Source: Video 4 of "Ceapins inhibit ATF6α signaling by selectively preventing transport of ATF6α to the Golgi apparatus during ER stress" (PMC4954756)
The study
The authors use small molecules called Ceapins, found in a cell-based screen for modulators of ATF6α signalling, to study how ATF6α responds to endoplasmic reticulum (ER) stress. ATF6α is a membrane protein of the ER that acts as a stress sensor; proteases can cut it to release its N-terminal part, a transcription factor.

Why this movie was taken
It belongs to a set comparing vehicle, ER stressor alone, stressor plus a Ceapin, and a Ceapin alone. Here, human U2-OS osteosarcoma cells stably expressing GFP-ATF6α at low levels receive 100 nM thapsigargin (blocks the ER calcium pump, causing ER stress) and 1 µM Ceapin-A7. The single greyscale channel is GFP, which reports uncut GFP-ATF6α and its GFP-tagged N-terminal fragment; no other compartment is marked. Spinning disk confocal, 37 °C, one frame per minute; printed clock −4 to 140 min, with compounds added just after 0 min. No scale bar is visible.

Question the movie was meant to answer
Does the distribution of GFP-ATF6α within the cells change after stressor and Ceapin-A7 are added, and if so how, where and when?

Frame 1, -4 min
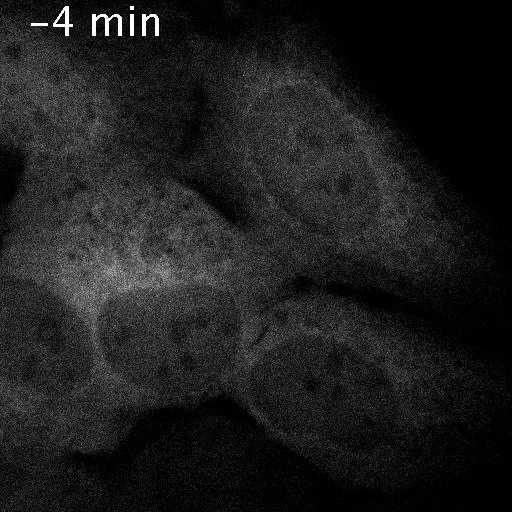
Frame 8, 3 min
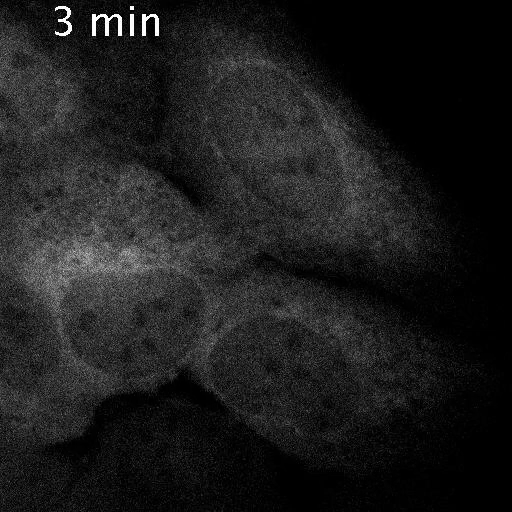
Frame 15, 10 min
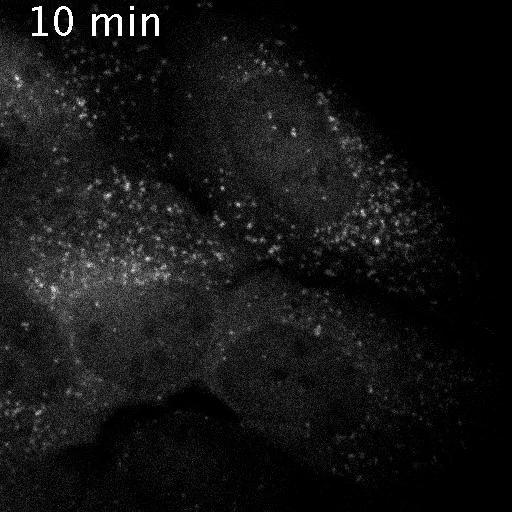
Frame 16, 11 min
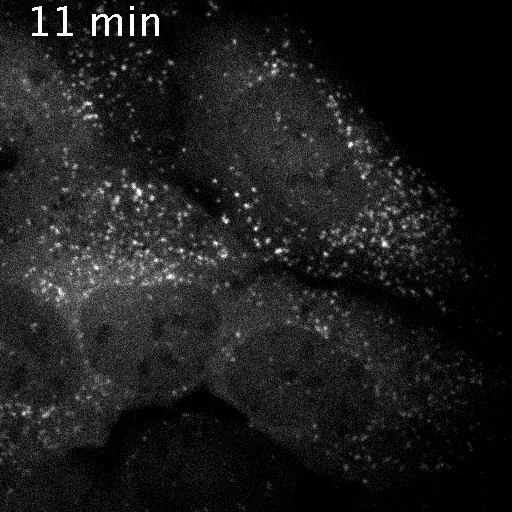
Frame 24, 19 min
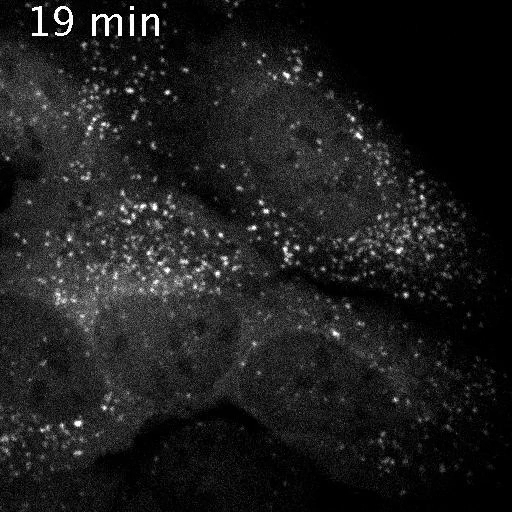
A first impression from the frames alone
GFP-ATF6α collapses from diffuse ER into many scattered foci after a lag, almost in one step and in every cell. Seen: the sensor is still diffuse at 4 min (frame 9). Foci first appear at 5 min according to the notes and are abundant at 8 min (frame 13), while the haze between them fades. Inference: a short lag followed by a synchronous switch fits drug entry reaching a threshold for capture of existing sensor, and is too fast for new synthesis. The foci are scattered, not juxtanuclear, so this is not ordinary Golgi delivery. Established in later work cited in the notes: Ceapins tether ATF6α to peroxisomal ABCD3. The background does not predict such foci. Whether onset is a threshold (nucleation-like) or graded process is open.

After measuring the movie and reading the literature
Stress sensor clusters minutes after drug arrives
In all four clearly measurable cells of this movie, dots of the stress sensor ATF6α first appear between 4 and 5 minutes after a blocking drug is added and then brighten for tens of minutes; the paper already reports the rapid dots, and the cause of the delay was not tested.

What could not be tested comes first: when drug reached the cells, whether the foci are peroxisomes, and what happens between one-minute frames. The cause of the lag is therefore inference.

ATF6α sits in the ER until stress sends it to the Golgi. In Video 4, cells receive thapsigargin plus Ceapin-A7. In 4 of 4 clearly measurable cells, foci are absent at 4 min and plentiful at 5 min (about 3 per region rising to 27-37). Two further regions, dim or at the edge, rise late or barely, so 'every cell' is too wide. All 10 regions in three other Ceapin movies form foci; 0 of 4 regions in the vehicle and thapsigargin movies do so at this time, despite similar or larger drift. Drug, not handling or stress, is responsible.

'Collapse in one step' is not supported. The first positive frame holds roughly 55-75% of the later number, and isolated foci brighten 1.2-1.9-fold over the next 50 min in 4 of 4 cells. Brightening repeats in Video 6 (4 of 4) and Video 3 (2 of 2), but not in Video 9 (1 of 4 before washout). A loss of ER haze in frames 9-13 could not be separated from flicker: it began before foci and recovered.

Nor is an internal threshold shown. One of four cells in Video 6 already passes the onset criterion at 4 min; the two cells in Video 3 rise gradually; and all four regions in Video 9, with the same nominal A7 dose, start at 2-3 min. Foci planted into frame 9 at 20% of their frame-10 brightness were practically invisible, so an earlier ramp could hide. Methods state that 6x drug was added between one-minute frames, two wells per addition, with time zero the preceding frame. Uneven mixing and entry, shared by neighbouring cells, would give both synchrony within a field and variable lag between wells. I hold this at about 65%; a cooperative switch at 6-8%.

The first reader rightly rejected new synthesis and Golgi delivery: the paper shows foci with cycloheximide and no Giantin overlap. PMC6588346, opened, shows that foci coincide with peroxisomes and need ABCD3, but in fixed HEK293 cells at 30 min.

The source paper calls the foci rapid and shows them at 5 min (Fig. 1; supplement 3), 6 min (supplement 2), 3 min (Fig. 2) and 10 min (Fig. 6I). What it does not seem to plot is a time course. Only those small counts are additional, and they are of modest interest.

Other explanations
1. Threshold or nucleation switch inside cells. For: one-frame jump in 7 of 8 A7 cells in V4+V6. Against: 1 of 8 already above criterion at 4 min, sub-threshold foci undetectable, later growth in number and brightness, gradual V3 (2/2), earlier V9 (4/4). 0.08.
2. ATF6α self-clustering in the ER (2016 oligomer model). For: endogenous ATF6α is in small foci before drug. Against: foci require ABCD3 and coincide with peroxisomes in HEK293. 0.1.
3. Ordinary Golgi delivery. Against: scattered, within minutes, V2 0/2 at that time; Giantin does not coincide (Fig 3D, K). <0.02.
4. Artefact of addition, focus return or splice as the source of foci. Against: V1/V2 drift up to 31 px/frame with no lasting foci. <0.02; as an exaggeration of the sharpness about 0.25.
5. New synthesis. Against: speed and cycloheximide. <0.02.
6. Later contrast growth is only clumping. Against: isolated foci brighten in V4 4/4, V6 4/4, V3 2/2; for: V9 1/4 only. 0.2 as the main cause.

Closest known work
Nearest: PMC4954756 (source, opened): same foci, cells, drugs and time scale; lacks onset kinetics. 
PMC6588346 (opened at passages): Ceapins tether ATF6α to peroxisomal ABCD3; foci coincide with ABCD3/PEX14 and vanish on ABCD3 or PEX19 knockdown; repeats 'rapidly and reversibly forms foci without requiring new protein synthesis'. Differs: imaging passages read use fixed HEK293 cells at 30 min; no minute-scale onset found.
PMC4954757 (companion, opened at 'foci'): cites trapping in foci, IC50 600 nM.
PMC4954752 and ER-peroxisome tether papers seen only as search hits.
Left as new: only the onset timing, number and brightness counts in this handful of cells.

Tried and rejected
My first reading, that site number is fixed early and only brightness grows, was narrowed after per-cell counting: number nearly doubles in 2 of 4 V4 cells and rises 3-4-fold in V3, and V9 foci do not brighten. A three- to fourfold rise in variance is 1.2-1.9-fold in isolated-focus amplitude. Haze loss not separable from flicker. Nucleolar-template focus test confounded by drift; band sharpness showed no clear defocus. Splice, repeat and saturation checks negative. Onset differences under one minute cannot be resolved. Videos 5, 7, 8, 10-13 not opened (limit of five).

